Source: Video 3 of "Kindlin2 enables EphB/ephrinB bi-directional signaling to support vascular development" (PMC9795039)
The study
The authors study how the protein kindlin2 and the membrane ligand ephrinB2 relate to each other, in cultured cells and in zebrafish. In the zebrafish part, one-cell-stage embryos are injected with mRNA for ephrinb2a, either wild type or a mutant (4A) in which four residues of the cytoplasmic tail (NIYY motif) are replaced by alanine, and the blood vessels and circulation are examined.

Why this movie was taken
It is the uninjected control for the movies of injected embryos. It shows a live zebrafish embryo at 30 hpf, with no mRNA injected. The picture looks like transmitted light, with no fluorescent marker visible; a single panel shows part of the body. Lines and arrowheads were added by the authors: red lines outline the lumen of the artery, blue lines the lumen of the vein, and arrowheads mark the direction of blood flow. The scale bar reads 50 pixel; its size in µm, the frame interval and the playback speed are not given, and no clock is printed. The small yellow mark at top right is not explained.

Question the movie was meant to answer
In an uninjected embryo, do blood cells move within the outlined artery and vein, and if so, along what path?

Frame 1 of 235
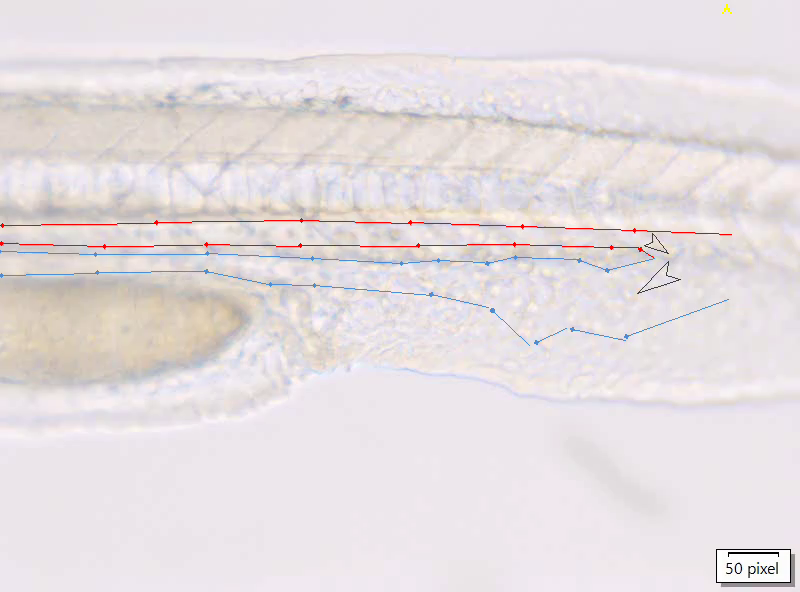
This is the trunk-to-tail region of a 30 hpf zebrafish embryo, where a simple circulatory loop runs beneath the notochord. The yolk extension tapers to its end near the anal region, with the tail beyond it. Dorsally lie the oblique boundaries between muscle segments and the notochord, whose large vacuolated cells stiffen the axis. Directly below, the authors outline the artery, then the vein, which broadens behind the yolk extension into the caudal venous region.

At this stage, the heart normally drives primitive red cells tailward through the dorsal aorta; they turn into the caudal vein and return headward. The authors' arrowheads mark that path, one tailward in the artery and one headward in the vein. In other work, arterial ephrinB2 and venous EphB4 help keep the two vessels separate, and kindlin2 supports integrin adhesion. This uninjected embryo provides the baseline against which ephrinb2a mRNA, wild type or 4A, can be judged.

The body plan looks orderly, with regular segments and two distinct vessel tracts. Small rounded profiles within the outlines are probably blood cells, though in the broad venous region some may be vessel-wall or surrounding mesenchymal cells. One still cannot show flow; displacement in later frames must do that.

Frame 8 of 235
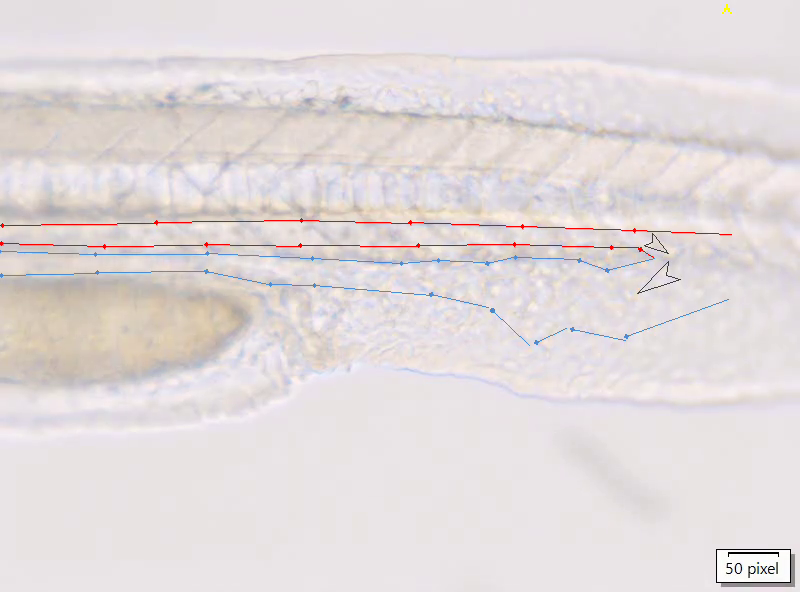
Blood is circulating: red cells run tailward through the artery and headward through the vein while the body stays still. Muscle segments, notochord and yolk extension do not shift, yet small dark cells in the artery advance from one frame to the next, and the vein's cells move the opposite way. The authors' arrowheads are therefore borne out in the trunk.

Arterial flow is uneven within these few frames. Cells slow from several cell lengths per frame to little more than one around frame 5, then speed up again by frame 8. That surge and pause is what a beating heart would impose on the vessel it fills. The cells are pale, so many can be matched only during the slow phase. The rounded profiles that stay put in the broad caudal venous region are more likely wall, mesenchymal or resting blood cells than circulating ones.

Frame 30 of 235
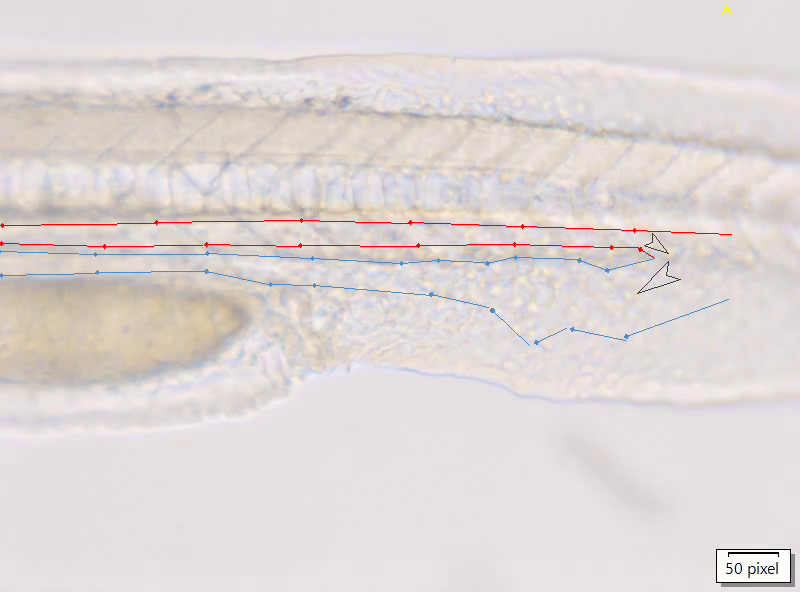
The heart keeps driving red cells round the loop, and the returning blood takes two routes in the tail. Arterial cells slow to one or two cell lengths per frame around frames 14-15 and again around frame 24, and run faster in between, so the surge seen earlier repeats at a roughly steady interval. Venous cells stream headward, at about four cell lengths per frame.

In the caudal venous region moving cells lie in two channels, a dorsal one close below the artery and a ventral one along the lower outline, with a still island of tissue between them. The channels join before the vein narrows over the yolk extension. The broad outline is therefore not one open lumen. In other work the caudal vein plexus forms by sprouts that interconnect once circulation begins, and its perfused area grows from about 30 hpf (PMC6026200). The rounded cells of the island keep their places, and no moving cells appear outside the outlined vessels.

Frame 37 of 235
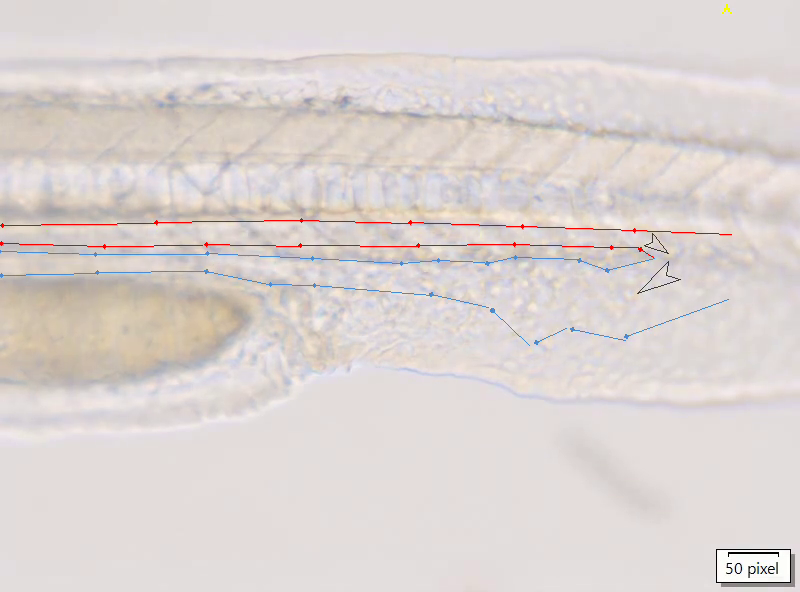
Circulation continues through this short interval, including another slow phase of the arterial pulse around frames 33-34, when each cell advances little more than one cell length per frame before the next surge. The yolk extension is a useful built-in control, because it has no circulation: its specks hold still while the cells in the artery above are carried tailward and those in the vein beside it headward.

One cell does not join the stream. It rests against the ventral side of the vein, a few cell lengths headward of the yolk-extension tip, while other cells pass it. It could be a red cell adhering to the endothelium or a primitive macrophage; without a marker I cannot tell. In the tail, the dorsal and ventral venous channels both carry moving cells, and the tissue between them is still.

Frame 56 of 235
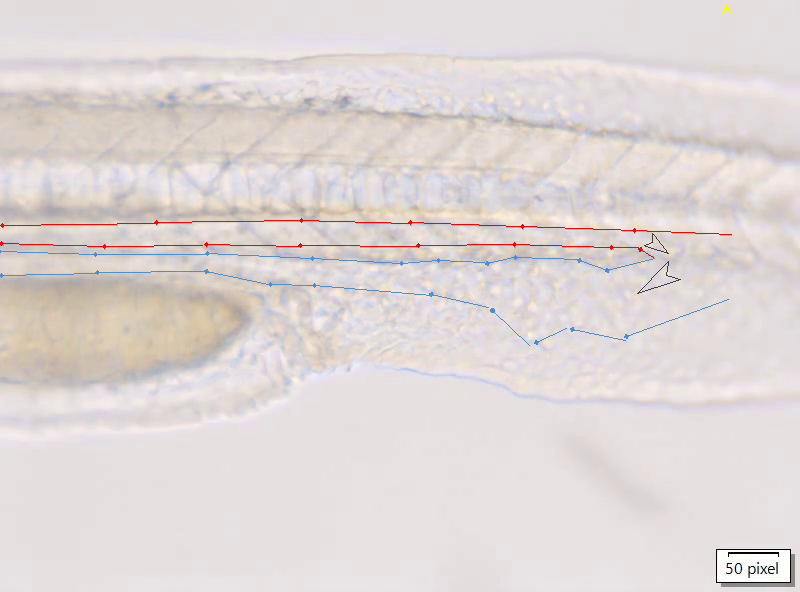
The embryo's loop runs steadily. Arterial cells slow around frames 43 and 52 and move several times faster between them, so the slow phases recur about every nine to ten frames. The file repeats a picture about every tenth frame, but the slow phases drift against that repeat, so the rhythm belongs to the blood. The heart lies outside the view, and this pulse is its trace in the aorta.

Venous cells keep returning headward, and both channels of the caudal venous region carry cells. Neither vessel fills or swells where artery meets vein, as expected if cells leave through the vein about as fast as they arrive. The lone cell on the ventral side of the vein stays put despite the passing stream, so something is probably holding it there. The body does not twitch, perhaps from anaesthesia, though none is mentioned.

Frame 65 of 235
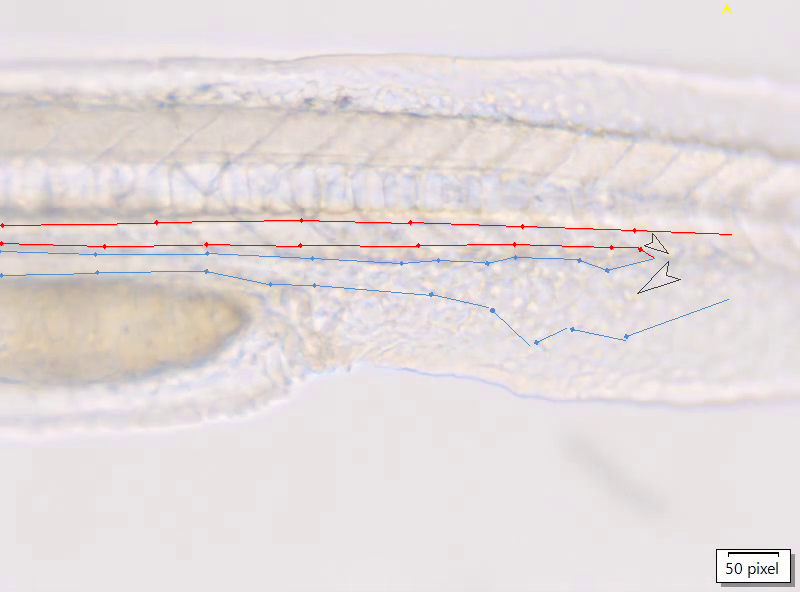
The arterial pulse repeats: cells slow to one or two cell lengths per frame around frame 62, then quicken to several by frame 65. The whole picture softens slightly, but softening cannot carry cells in opposite directions in two neighbouring vessels, so the movement is blood.

The vein keeps a headward stream with less contrast between fast and slow phases than the artery. In other work, aortic flow pulses with each heartbeat and the pulse is damped on its way through the bed to the veins, which fits. Both the dorsal and ventral channels of the caudal venous region carry cells here. The rounded cells between them stay in place, as expected of resident tissue around the channels, and the lone cell on the vein's ventral side above the yolk extension still rests there.

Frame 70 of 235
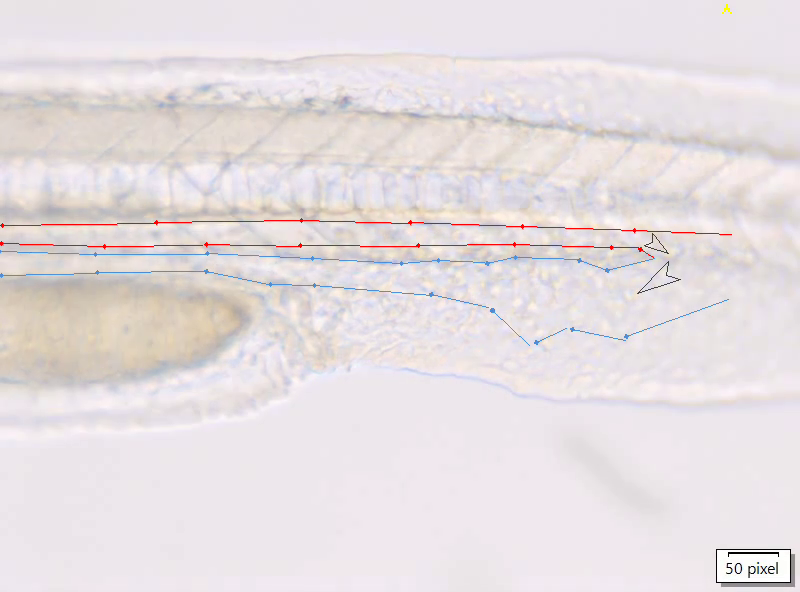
Blood keeps flowing through these few frames, mostly in a fast phase of the arterial pulse, when cells jump several lengths per frame and are hard to match one by one. The arterial pattern is renewed from frame to frame while the notochord above it stays fixed. A slight brightening reaches the empty water too and says nothing about blood content.

The rounded cells between the two venous channels hold their places beside moving blood, so they are not part of the stream. In other work this region at about 30 hpf is the posterior blood island, where erythromyeloid progenitors arise and stay beside the vein. Some of these cells are probably such progenitors, though without a marker they cannot be told from endothelium or mesenchyme. In the trunk, the resting cell on the vein's ventral side has still moved less than a cell length since the start.

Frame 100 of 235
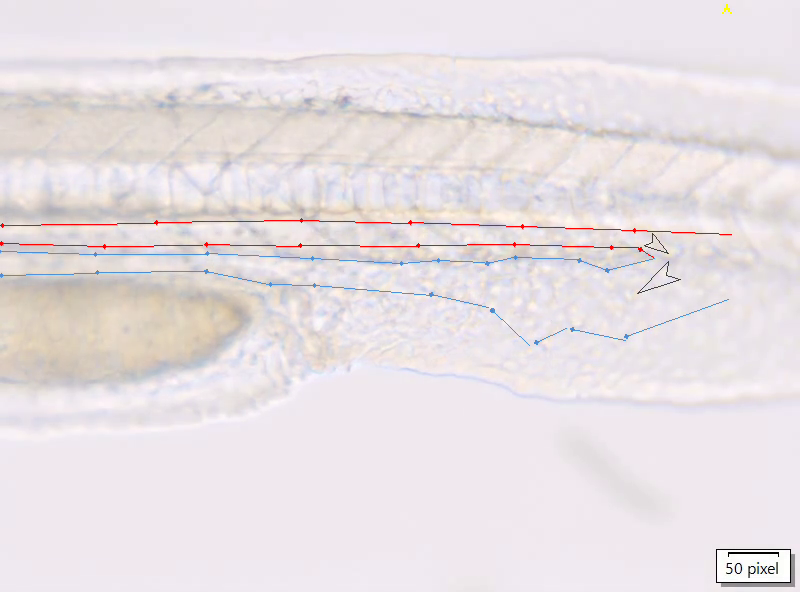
The loop keeps running, but its two venous branches share the blood unequally. From about frame 73 to 84 the ventral channel of the caudal venous region carries almost no cells, while the dorsal channel stays busy; cells then reappear in the ventral one. The dorsal branch is therefore the steadier return route, and the ventral one fills in bouts. Probably a small difference in resistance, or the way cells happen to divide at the turn, decides which branch they enter. Plasma may still pass through the emptied channel unseen.

The artery keeps carrying cells tailward and the vein headward. No cells stream between the muscle segments, which fits other work in which intersegmental vessels are still sprouting or only beginning to open at this age. The resting cell above the yolk extension has shifted headward by only about half a cell length since the start.

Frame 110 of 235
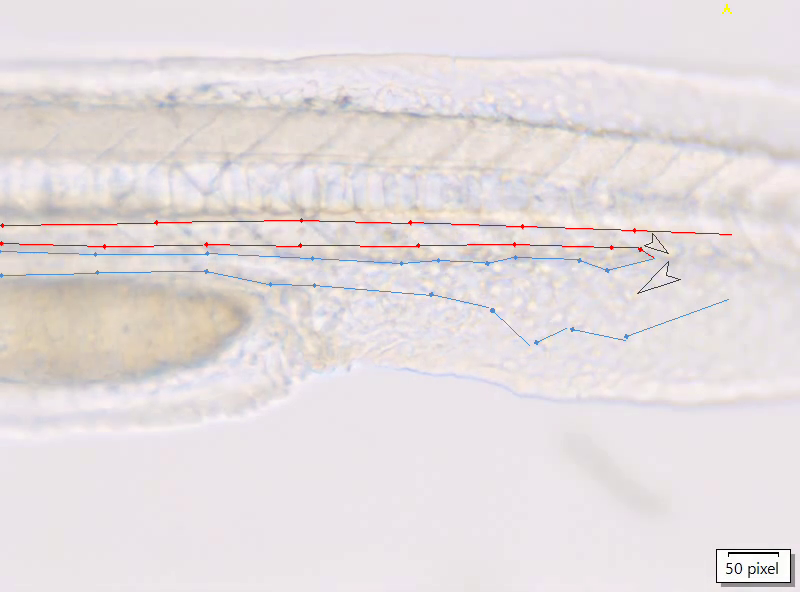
Arterial blood surges and slows once more: a clump of cells above the yolk extension is swept tailward past the level of its tip between frames 105 and 109, with steps shrinking from about four cell lengths per frame to about two. Venous cells continue headward. A slight dimming reaches the surrounding water and does not report blood content.

The artery and vein run as separate streams alongside the yolk extension. In other work VEGF and Notch signalling set arterial identity, including ephrinB2 expression, before circulation starts. Opposite flow in two neighbouring tracts shows that, in this uninjected embryo, the separation is functional as well as anatomical. The drawn outlines do not move and so cannot themselves reveal wall pulsation.

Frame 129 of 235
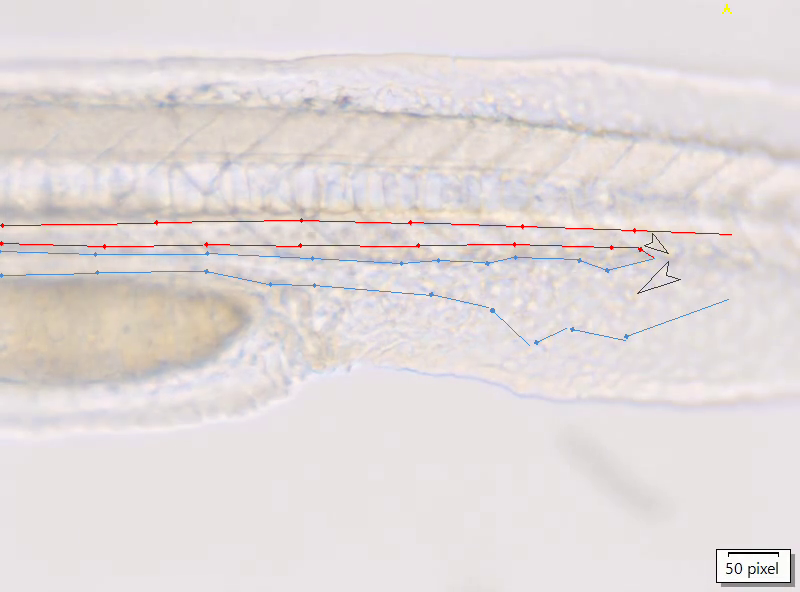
Red cells round the bend from artery to vein here, which completes the visible loop. The ventral venous channel is almost empty from about frame 115 to 123. Then a small group of cells appears at the turn, curves ventrally around the tail end of the tissue island and runs headward along the ventral channel by frame 127, with others following. Cells move about one and a half cell lengths per frame there, slower than in the single vein over the yolk extension. A slower current would be expected where blood divides between branches.

The turn lies well short of the tail tip, and no moving cells appear beyond it. In other work the circulated stretch lengthens tailward as development proceeds. The artery slows around frames 118 and 128, in keeping with the earlier pulse. The rounded cells of the island stay still and could include red cells not yet released, but that remains a guess.

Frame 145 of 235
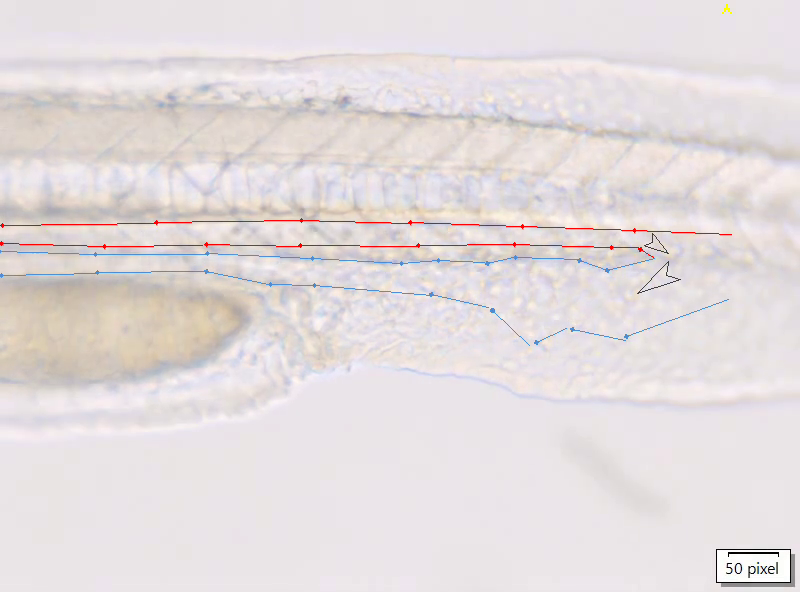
Circulation continues, and the red cells prove unevenly spaced. Toward the end of this interval a dense group occupies the artery above and behind the yolk-extension tip, followed on its headward side by a long stretch with few cells. Both travel tailward together, so the coarser mottling at frame 145 is a crowd of cells passing. The transparent stretch is probably plasma, with the heart ejecting whatever mixture of cells and plasma reaches it.

The artery slows around frame 138 and quickens afterwards, in keeping with the earlier rhythm. Cells in the vein run headward, and both caudal channels carry them. Fixed oblique streaks also cross the artery, probably muscle or segment boundaries, so only profiles that change place count as blood. The cell resting on the vein's ventral side is passed by the stream but stays attached.

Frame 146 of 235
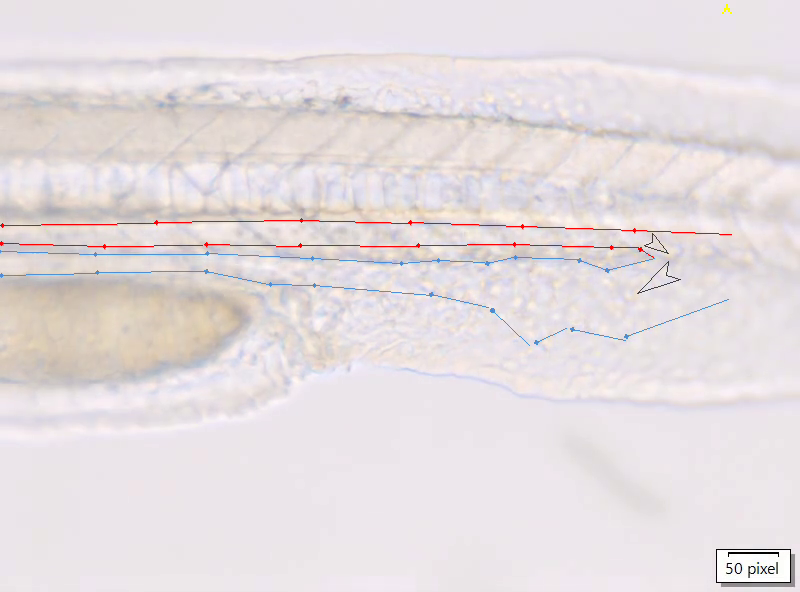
In this single step the arterial red cells move tailward by about two cell lengths. The dense group above and behind the yolk-extension tip keeps its arrangement closely enough to be matched, and the cell-poor stretch behind it advances as well. The artery is slowing toward the next pause of its pulse, which is why cells can be matched over one frame. The patches seen at frame 145 have thus moved on with the stream.

Muscle segments, notochord and yolk extension do not move, and the rounded cells between the venous channels keep their places. The venous cells move farther per frame than the arterial ones at this phase, so they are harder to match here.

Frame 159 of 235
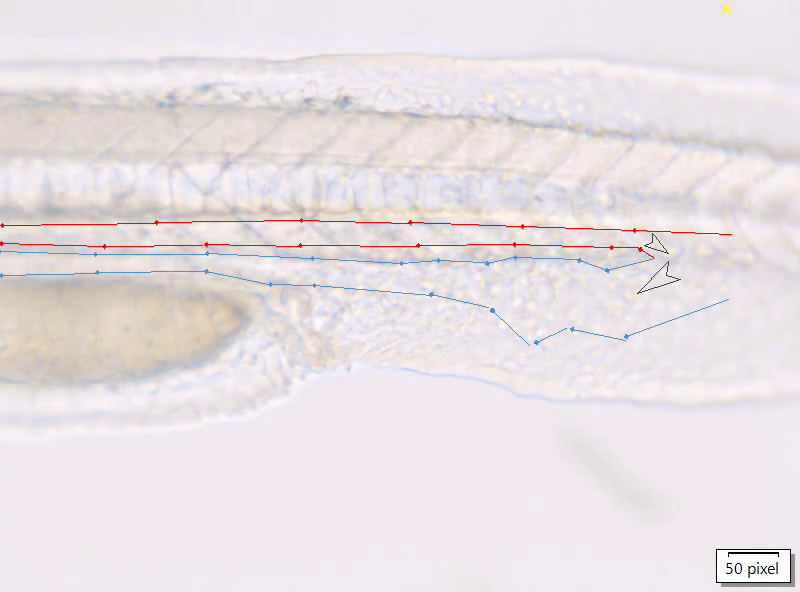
Blood keeps circulating, and the artery passes through two slow phases, around frames 147 and 157, about ten frames apart. In each, cells fall to one or two lengths per frame, still moving tailward. The aorta's flow therefore slows between beats, without a clear reversal in the cells that can be followed.

The cell-poor stretch that entered behind the dense group travels tailward past the yolk-extension tip, and new cells follow it. Fixed and moving features are superimposed here: short oblique streaks return in the same places and are probably muscle or segment boundaries, since muscle flanks the vessel in the transparent body, while the round dark profiles are replaced by others. Venous cells run headward past the one resting cell on the vein's ventral side.

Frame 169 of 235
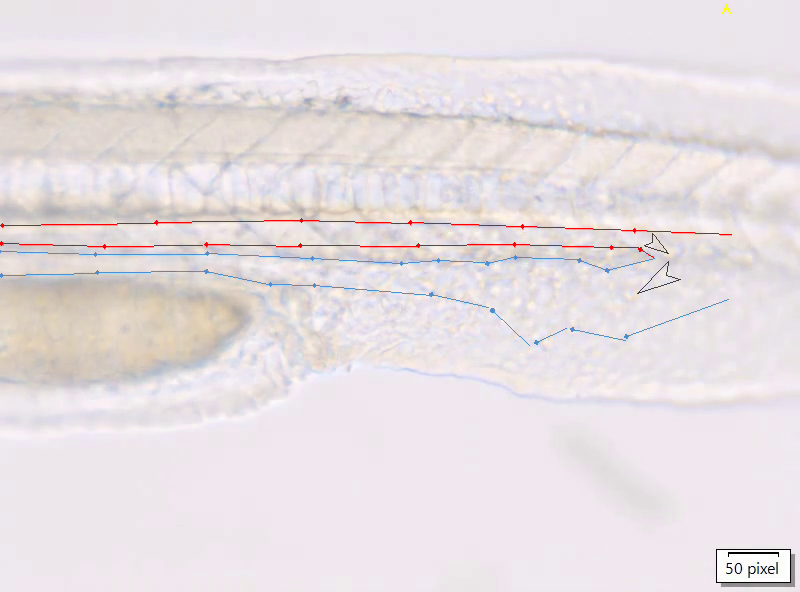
The artery slows again around frame 166 and then quickens, and red cells can be followed tailward through the slow phase, one or two cell lengths per frame. At first its headward stretch holds few cells, and by frame 169 new ones have entered from the trunk. This fits an uneven supply of cells carried in transparent plasma, as the earlier cell-poor stretch suggested.

The oblique streaks over the artery stay in place and are probably fixed muscle or segment boundaries, so they should not be counted as blood. Cells in the vein continue headward. The cell on the vein's ventral side begins to edge headward at the end of this interval. Its total shift since the start is still only about one cell length, so its hold on the wall has perhaps begun to weaken.

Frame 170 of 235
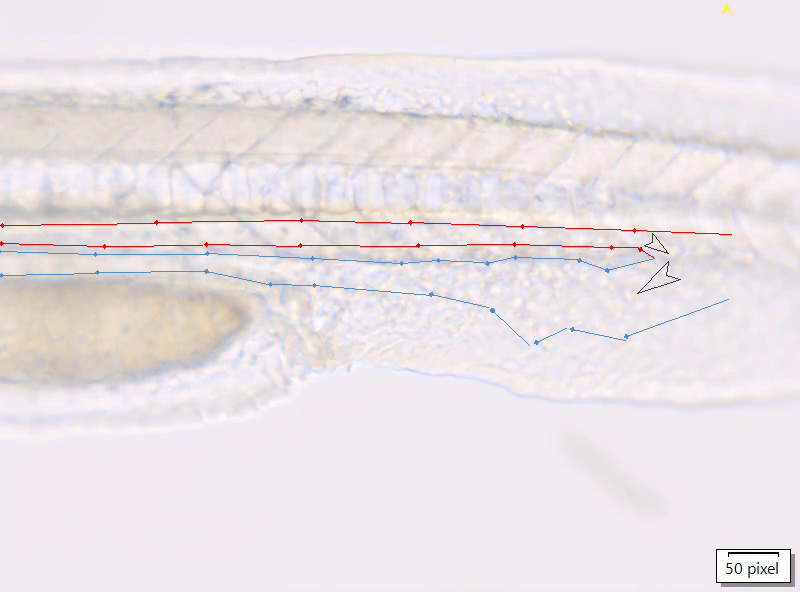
The arterial cells change arrangement completely in this single step while the muscle segments, notochord and yolk extension stay fixed. The step falls between two slow phases of the pulse, when cells travel several lengths per frame, so most cannot be matched individually. The missing match reflects fast flow rather than a pause.

The cell on the ventral side of the vein shows the contrast. It is still beside its resting place, having shifted about one cell length since the movie began, and the spot it long occupied has cleared. The rounded cells between the two caudal channels do not move. A slight lightening of the tissue does not affect these readings.

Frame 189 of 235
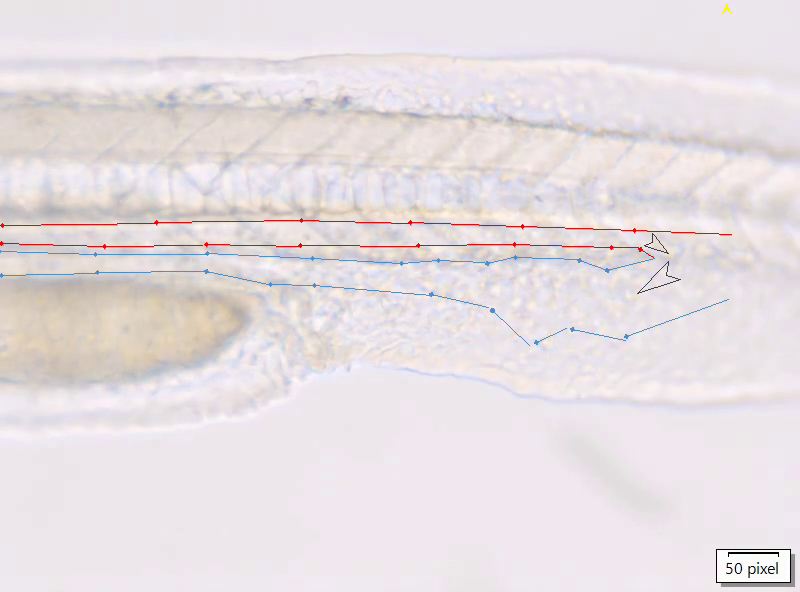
The heartbeat continues to shape arterial flow, with slow phases around frames 176 and 185, when cells advance little more than one length per frame. Cells carried through the turn enter the caudal vein. The ventral channel shows a run of cells moving headward around frames 174-179 and few around 185-188, while the dorsal channel stays occupied. The ventral route is again the intermittent one.

The cell on the ventral side of the vein is now creeping headward, moving more than half a cell length in this interval. The stream beside it covers several cell lengths in each frame. It is probably rolling or crawling along the wall, either a tethered red cell being released or a primitive macrophage. Its direction matches the flow, which favours passive dragging but does not exclude active migration.

